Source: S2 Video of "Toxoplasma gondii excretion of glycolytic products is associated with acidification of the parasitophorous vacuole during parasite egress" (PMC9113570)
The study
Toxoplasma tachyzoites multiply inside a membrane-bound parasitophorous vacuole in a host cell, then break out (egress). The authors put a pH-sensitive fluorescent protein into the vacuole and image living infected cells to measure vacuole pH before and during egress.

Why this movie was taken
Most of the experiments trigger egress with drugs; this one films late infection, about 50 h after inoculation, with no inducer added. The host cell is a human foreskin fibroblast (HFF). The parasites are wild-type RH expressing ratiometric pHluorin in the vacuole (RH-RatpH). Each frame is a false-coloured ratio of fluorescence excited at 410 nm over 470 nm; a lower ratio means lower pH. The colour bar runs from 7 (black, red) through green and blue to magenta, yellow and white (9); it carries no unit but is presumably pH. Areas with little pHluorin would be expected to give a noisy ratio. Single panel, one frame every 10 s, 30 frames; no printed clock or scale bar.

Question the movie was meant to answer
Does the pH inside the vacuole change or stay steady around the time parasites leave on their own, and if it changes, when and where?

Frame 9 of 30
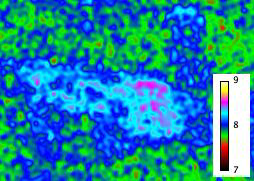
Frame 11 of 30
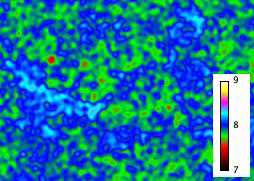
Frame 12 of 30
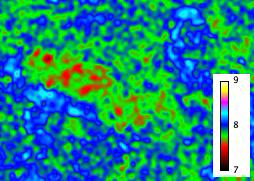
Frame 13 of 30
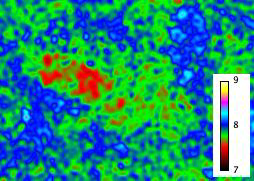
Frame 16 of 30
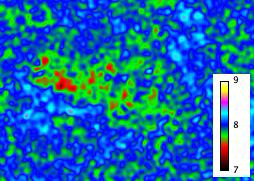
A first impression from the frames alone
The alkaline lumen collapses in an ordered sequence, and the part that falls later ends up lowest. Seen: the broad end falls first (about 8.3 at 80 s, 8.1 at 90 s, just over 7.9 at 100 s) while the narrow end is still near 8.2 at 90 s. The narrow end then drops below its surroundings within about 20 s, with patches near 7.5, whereas the broad end levels off at about 7.8. The oblique flank strip falls last. One uniform membrane-wide event or simple dilution would not give this order and an undershoot. Inference: parasite groups or adjoining vacuoles may switch on proton export in sequence, relayed by a diffusing signal. The broad end may look milder because it had already lost reporter or parasites by the time the narrow end acidified, so acidification and rupture could overlap in different parts of one infection.

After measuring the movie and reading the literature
Two touching vacuoles acidify in a staggered order
In one filmed event the pH drop does run from the broad end to the narrow end, but the paper's own figure shows these are two touching parasite vacuoles, the first marked as leaking at the frame where its pH starts to fall and the second two frames later; whether the first set off the second is untested.

What cannot be tested comes first. The raw 410 and 470 channels of this movie are not available, nor is a calcium signal or a second pair of vacuoles. Causes are therefore open, and everything below rests on one event.

Toxoplasma vacuoles turn more acidic around the time parasites break out. The first reader saw the broad end of 'the' vacuole fall first, the narrow end later and lower, and a flank strip last, and suggested proton export switching on in sequence.

The order is real. In frame 10 the broad part had completed 41% of its drop and the narrow part 10%; their half-drop times differ by 0.7-0.8 frame. The depth claim is weaker. The narrow part has a core 0.2-0.3 below background, which fading cannot give, but it was already 0.08 lower at the start and the mean gap did not widen. Its far end, the last to fall, is among the least deep. The strip lies mostly outside the vacuoles and that part never drops below background.

The key correction is in the source paper. Fig 1G outlines two touching vacuoles, A (narrow) and B (broad), with a trace and a rupture marker for each. My movie traces match its curves frame for frame, r above 0.999. B is marked as leaking at the frame where its fall begins; A two frames later, when its fall is nearly complete. About half of B's decline follows its own marker, so it is not pure pre-exit acidification. This supports the reader's closing caveat that acidification and rupture overlap.

Some measurements go against a simple two-vacuole step. There is no jump at the shared boundary: half-drop times drift smoothly from 9.8 at B's far side to 11.2 at A's far end. Blur, overlap and hand-fitted outlines may smooth this, or a real front may cross both. Also, A's low signal does not recover relative to background by frame 30, unlike induced vacuoles in Fig 1E, so residual reporter may contribute. The two induced single-vacuole pH movies show no clear internal order, and reporter left a third vacuole evenly; these are drug-induced, so they are imperfect controls.

The paper counts a pH fall in 10 of 12 natural events, and I found no text on order or neighbours. It links host calcium to acidification under induction, which makes a relay from B to A possible but untested. A common trigger fits as well.

Fig 1G spaces frames at 20 s, Methods at 10 s, so all delays are uncertain twofold. The finding is mainly a figure already in print; the only remainder is the graded timing in one pair.

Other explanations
1) Progressive fall along the lumen, the first reader's main idea. For: half-drop time drifts smoothly by about 0.65 frame along B and 0.7 frame along A. Against: two vacuoles, not one; no clear internal order in 2 of 2 single-vacuole pH movies. Blur, motion and vacuole overlap can also grade it. 30% that a real internal progression exists; proton export as its cause is untested.

2) Reporter loss without acidification. For: B's marker is at onset and B ends only 0.05-0.11 below background. Against: A's core is 0.2-0.3 below background, which fading toward background cannot give, and A's fall precedes its marker. 15% for B alone, 5% for both.

3) Low residual signal from reporter held in or on remaining parasites, unmasked when the lumen empties. For: A's low signal persists to frame 30 without recovery relative to background. Against: A falls before its rupture marker. 40% as a contributor to A's depth.

4) Channel-delay or motion artefact. Channels are about 0.9 s apart in S1. It could distort one frame, not the lasting change. 3%.

5) B sets off A, versus a common trigger or coincidence. A's strip nearest B does lead its far end (10.50 versus 11.18). A host-wide trigger that starts nearer B predicts the same. Undecidable with n = 1.

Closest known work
PMC9113570 (source, opened): the same event, vacuoles and traces are plotted in Fig 1G. What it lacks is any discussion found of the order, the graded spread across both vacuoles, or B's post-marker fall.
PMC4223073 (opened): bulk superecliptic pHluorin indicates acidification in induced egress and possibly before spontaneous egress; no single-vacuole timing and no pairs.
Abstract openings only, not opened: PMC7763550 (host signalling needed for egress), PMC13183284 (Plasmodium exocytosis and vacuole rupture in space and time).
What is left as new after these: only the sub-frame graded timing across two neighbours, from one event. Eight searches found no paper on sequential egress of neighbouring Toxoplasma vacuoles; the index covers open titles and abstracts only, so this is weak evidence.

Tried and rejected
First outline overlay was misaligned and replaced by a scale-and-shift fit; the noise figure of 0.01-0.03 quoted earlier came from that misaligned overlay and is replaced by a check. The earlier statement that the narrow end 'had not moved' in frame 10 is narrowed: true of its far bins on raw values (z -0.7 to 0.1), not of A as a whole. Background-subtracted, even far A dips slightly (z -1.8 to -2.6), partly because background rose that frame. The S4 regional timing is weaker than first stated. Spill of alkaline reporter into the surroundings at frames 10-11 was within noise. Figure sampling at every second frame gave r 0.09-0.16 (misaligned outlines), frame-for-frame above 0.999. Strip as third step: rejected. No front speed in micrometres: scale bar read only at low resolution.

